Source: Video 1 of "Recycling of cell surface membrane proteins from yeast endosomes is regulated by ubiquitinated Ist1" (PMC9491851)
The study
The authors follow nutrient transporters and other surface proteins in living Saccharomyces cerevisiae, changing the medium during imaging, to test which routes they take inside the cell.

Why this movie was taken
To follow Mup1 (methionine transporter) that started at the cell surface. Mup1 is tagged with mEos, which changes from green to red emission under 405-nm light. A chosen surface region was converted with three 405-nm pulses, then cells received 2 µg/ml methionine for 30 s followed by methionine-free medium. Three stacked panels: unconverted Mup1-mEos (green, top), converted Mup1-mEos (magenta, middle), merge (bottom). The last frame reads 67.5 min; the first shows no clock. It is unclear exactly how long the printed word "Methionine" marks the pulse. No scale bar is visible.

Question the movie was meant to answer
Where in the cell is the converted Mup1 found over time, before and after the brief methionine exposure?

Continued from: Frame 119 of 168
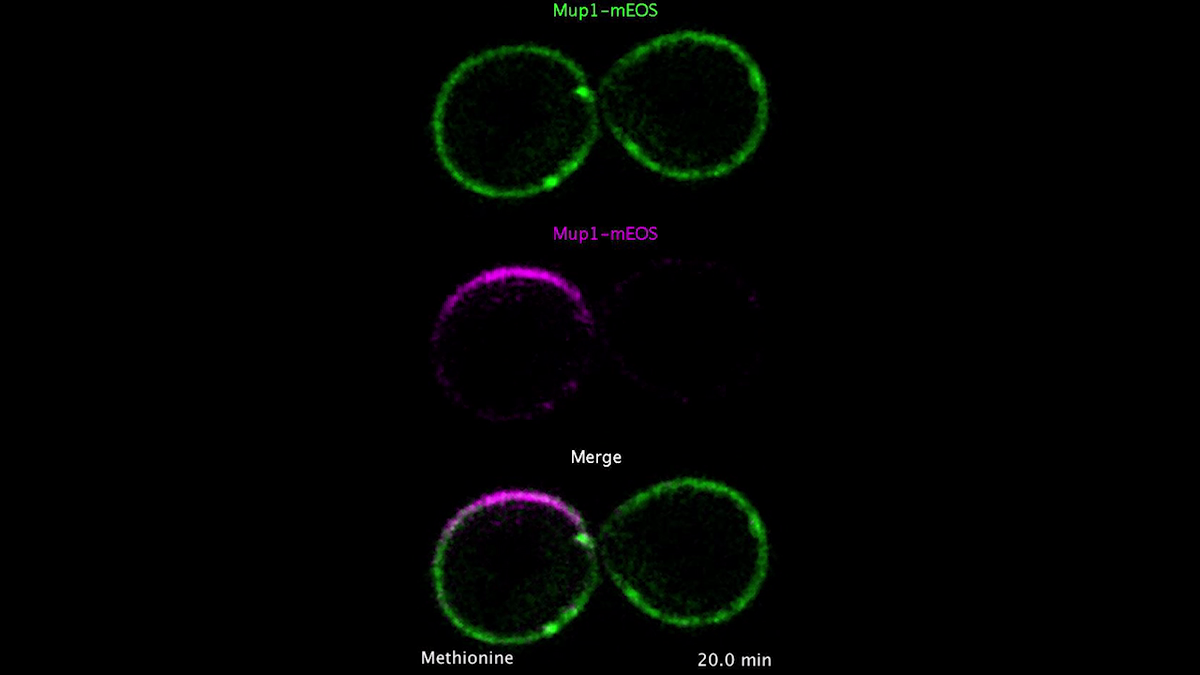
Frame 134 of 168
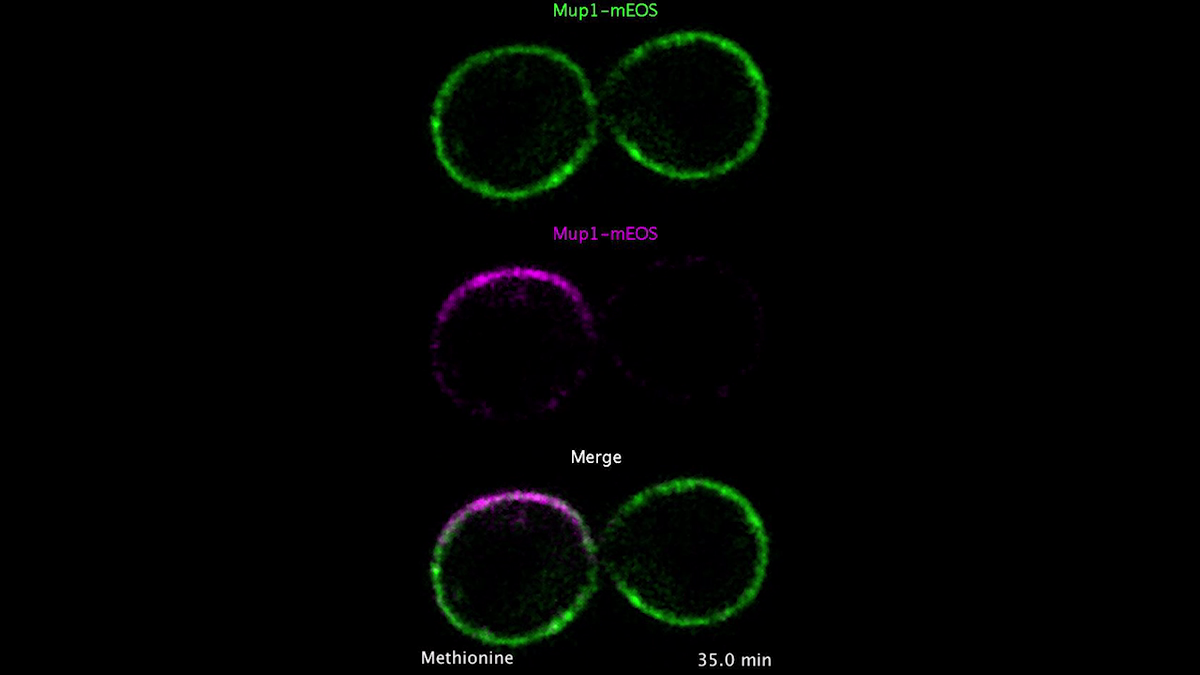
The tagged cell probably has an endosome carrying Mup1 just inside its membrane near the junction, but it is not building up an internal Mup1 pool. By 22.5 min a compact unconverted spot lies clear of the rim, close to where the bulging spot sat at 20 min. If they are the same structure, that spot was an endosome rather than a membrane patch; a separate Golgi or endosomal compartment remains possible. It is gone by 25 min, so it may have left the focal plane, fused or returned its cargo. No clear converted counterpart shows that it carried the tagged cohort.

The neighbour also shows a compact unconverted spot inside its tapered end at 27.5 min only. The same choices apply to it, and it again points to small, brief compartments rather than accumulation.

The dense sites on the far membrane of the tagged cell never leave the rim: the two trade brightness while keeping their places, as stable membrane domains would.

Converted Mup1 still peaks on its arc, about 15% weaker by 35 min and patchier, with overlap reaching the junction. Spreading, local return and bleaching could all contribute. No vacuolar build-up is evident, although acidity could dim mEos there.

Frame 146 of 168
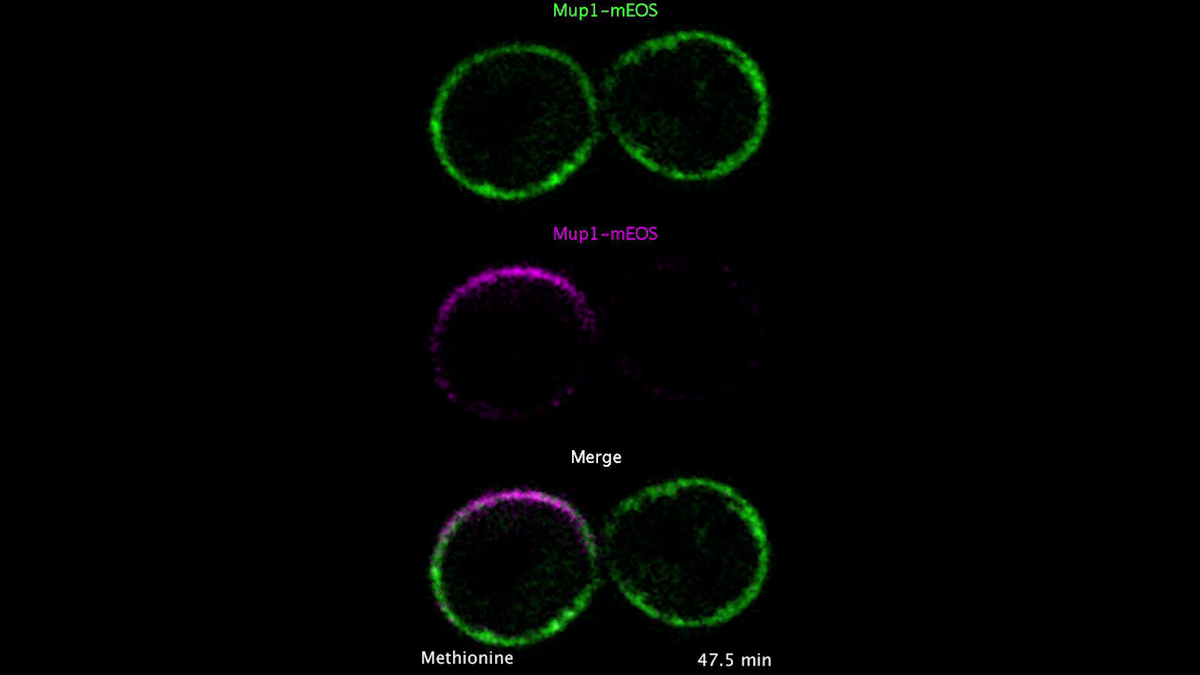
The tagged cell has now taken in surface-derived Mup1: at 37.5 min a compact converted spot, clearly separate from the rim, appears beneath the arc. A spot is present at every time point to 45 min, shifting closer to the membrane and then inward, as one mobile endosome might, though 2.5 min gaps allow several. This is the clearest evidence so far of internalised tagged cohort. At 40 min a second, fainter spot holding both forms lies inside the flank away from the neighbour. In companion movies of this study, internal Mup1 spots after methionine overlap or touch the endosomal ESCRT marker Vps4 and mostly avoid the Golgi marker Sec7, which favours an endosome here too.

The main spot also holds unconverted Mup1, whose level relative to converted Mup1 nearly doubles between 37.5 and 45 min. The compartment may be collecting cargo from other membrane regions, although newly made Mup1 or successive endosomes could contribute.

By 47.5 min it is gone, and neither the arc nor the vacuole visibly brightens. Recycling, vacuolar delivery or leaving focus all remain possible. The neighbour shows two internal unconverted spots at 45 min, without converted counterparts, and only a faint trace at 47.5 min. Most Mup1 in both cells remains at the surface.

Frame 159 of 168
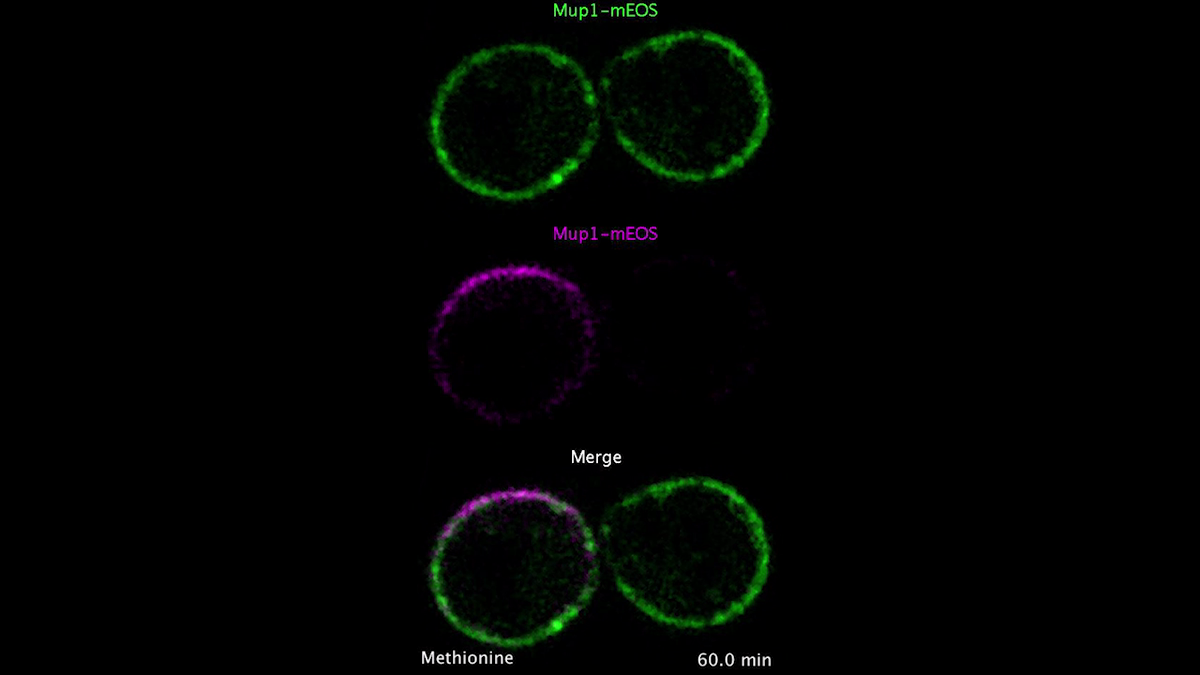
The tagged cell is keeping Mup1 at its surface nearly an hour after the methionine pulse, with no return of the converted endosome seen until 45 min. No compact converted spot appears clear of the rim at any time point from 50 to 60 min, so internal tagged Mup1 has not built up. The cargo could have recycled or reached the vacuole, where acidity might hide it; prolonged absence makes a simple excursion out of focus less likely.

Converted Mup1 still peaks on its arc, but the arc now holds only about 54% of the rim's converted signal, against 63% soon after methionine, and the flank and far membrane away from the neighbour carry slightly more than before. Uniform bleaching would not change these shares, so some tagged Mup1 has probably redistributed. Lateral spread could suffice: diffusion measured for other yeast transporters [PMC5799302] would carry them roughly 1–2 µm in an hour. Local return remains an alternative.

On the far membrane, one of the two dense sites dominates from 55 min and stays on the rim, favouring a membrane domain over a departing endosome. It holds clear converted signal at 57.5 min only, which could be a passing endosome or mixed membrane. The neighbour shows a short inner contour beside its outer membrane from 52.5 min, perhaps a membrane fold, cortical ER or an apposed endosome; it has no converted counterpart.

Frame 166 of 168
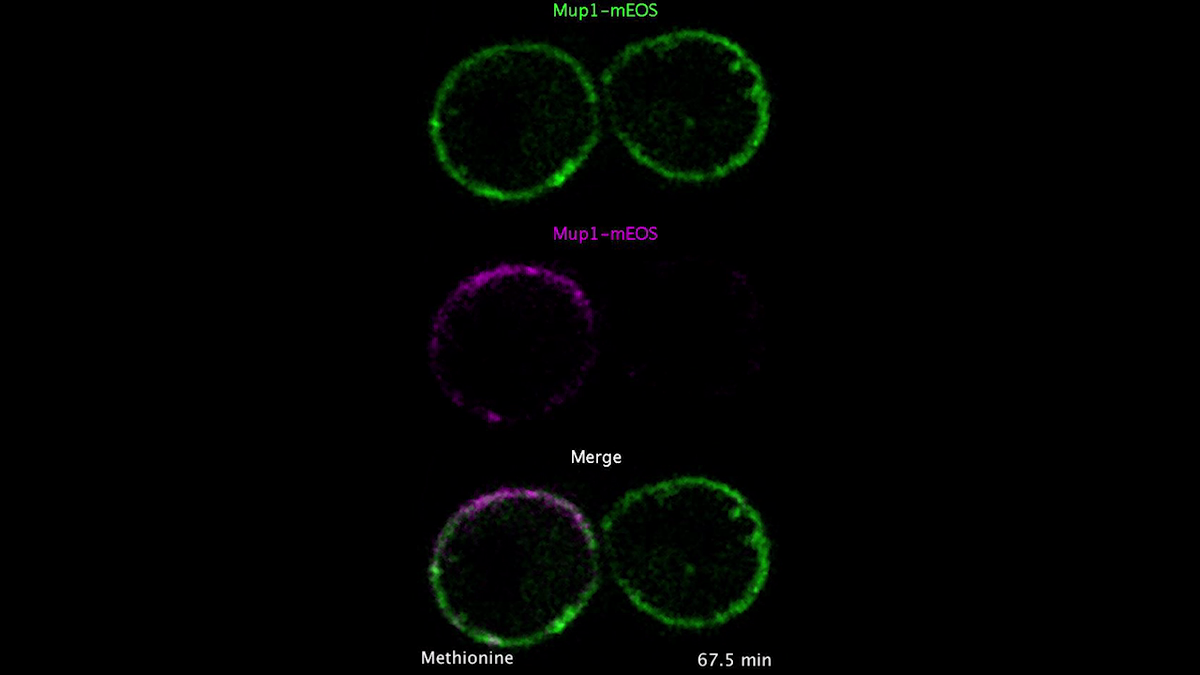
The tagged cell still carries surface-derived Mup1 through endosomes more than an hour after methionine. At 62.5 min a compact spot holding converted and unconverted Mup1 lies beneath the arc; at 65 min only a fainter, mainly unconverted spot lies deeper nearby, and it is gone by 67.5 min. Internal tagged Mup1 therefore comes and goes rather than appearing once.

Converted Mup1 also forms a small patch on the membrane opposite the arc from 62.5 min, which is strongest at 67.5 min, several times brighter than the rim around it. Slow lateral spread from the arc would give a smooth gradient, not an isolated patch, and the brighter unconverted cluster nearby lacks an equal converted signal, arguing against simple bleed-through. Endosomal return to a distant site is plausible. The patch lies in a stretch where unconverted Mup1 is also dense, however, so local clustering of already dispersed Mup1, or a membrane-apposed endosome, would look similar, and no delivery is seen. A mixed, inward-bulging spot on the flank at 65 min is similarly ambiguous.

Meanwhile the arc has dimmed further and holds only about half of the rim's converted signal. The neighbour shows unconverted spots inside its rim and one deeper by 67.5 min, perhaps endosomes or Golgi. Most Mup1 remains at both surfaces, with no visible vacuolar build-up.

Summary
Budding yeast hold Mup1 at the plasma membrane to import methionine when it is scarce. In other work, methionine triggers Art1–Rsp5 ubiquitination and endocytosis, after which Mup1 can go to the vacuole or possibly recycle. Here, before methionine, both cells carried Mup1 around their surfaces, and three 405-nm pulses tagged one arc in one cell by conversion in place. Between pulses the arc kept about 63–65% of that cell's converted rim signal, so spread was too small to measure.

After methionine, most Mup1 stayed on the surface. A brief candidate endosome with converted Mup1 appeared at 17.5 min. A clear internal spot was present from 37.5 to 45 min and absent from 47.5 to 60 min, with a fainter second one at 40 min; another appeared at 62.5 min. The arc lost almost half its brightness from about 10 min to the end, and its share of the rim fell to about half, while the far membrane gained slightly. Bleaching may explain part of the dimming but not the changed shares. From 62.5 to 67.5 min, a small converted patch sat on the membrane opposite the arc. No vacuolar build-up was seen. Visible uptake was therefore limited and intermittent; return to the surface is plausible but was not seen directly.

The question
Partly answered. Before methionine, converted Mup1 is mainly on the targeted arc (frames 21–98), with flanking signal and a faint, flickering rim; a diffuse patch beneath the arc stays in one place and does not grow between pulses, so it is not convincing uptake. After methionine, most remains on the surface, but some occupies internal spots, best shown at 37.5–45 min (frames 136–145) and 62.5 min (frames 161–163). Companion movies of this study, in which internal Mup1 spots overlap or touch Vps4 and mostly avoid Sec7, support calling these endosomes. Slow lateral diffusion at rates measured for other yeast transporters [PMC5799302] could produce the smooth loosening of the arc, so that is not proof of recycling. The isolated late patch (62.5–67.5 min) fits diffusion from the arc poorly and endosomal recycling better, but clustering of dispersed Mup1 or a membrane-apposed endosome could look similar. Without endosome or vacuole markers here, routes and vacuolar delivery are unresolved, and only one cell was tagged.

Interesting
1. The tagged cell keeps two dense unconverted Mup1 sites on its far membrane from the first frame to the last; they trade brightness but hold nearly the same positions through the methionine pulse. They may be eisosome-related domains that retain Mup1, since Mup1 is known to localise to eisosomes [PMC7860119]. Sure of the sites, unsure of their identity; image Mup1 with Pil1 and repeat in *pil1Δ*.

2. The internal spot's unconverted level, relative to converted, nearly doubles from 37.5 to 45 min, so one endosome may collect Mup1 from several surface regions or from new synthesis. Low confidence, since successive endosomes could mimic this; track it faster in three dimensions, with and without cycloheximide.

3. The neighbour, tapered toward the junction at first, looks rounder there by 67.5 min and has unconverted spots and an inner contour near its rim. The pair may be completing separation while Mup1 traffic is directed to the remodelling surface. Low confidence, because focus drift could explain it; test with septum, cortical ER and Golgi markers in z-stacks.

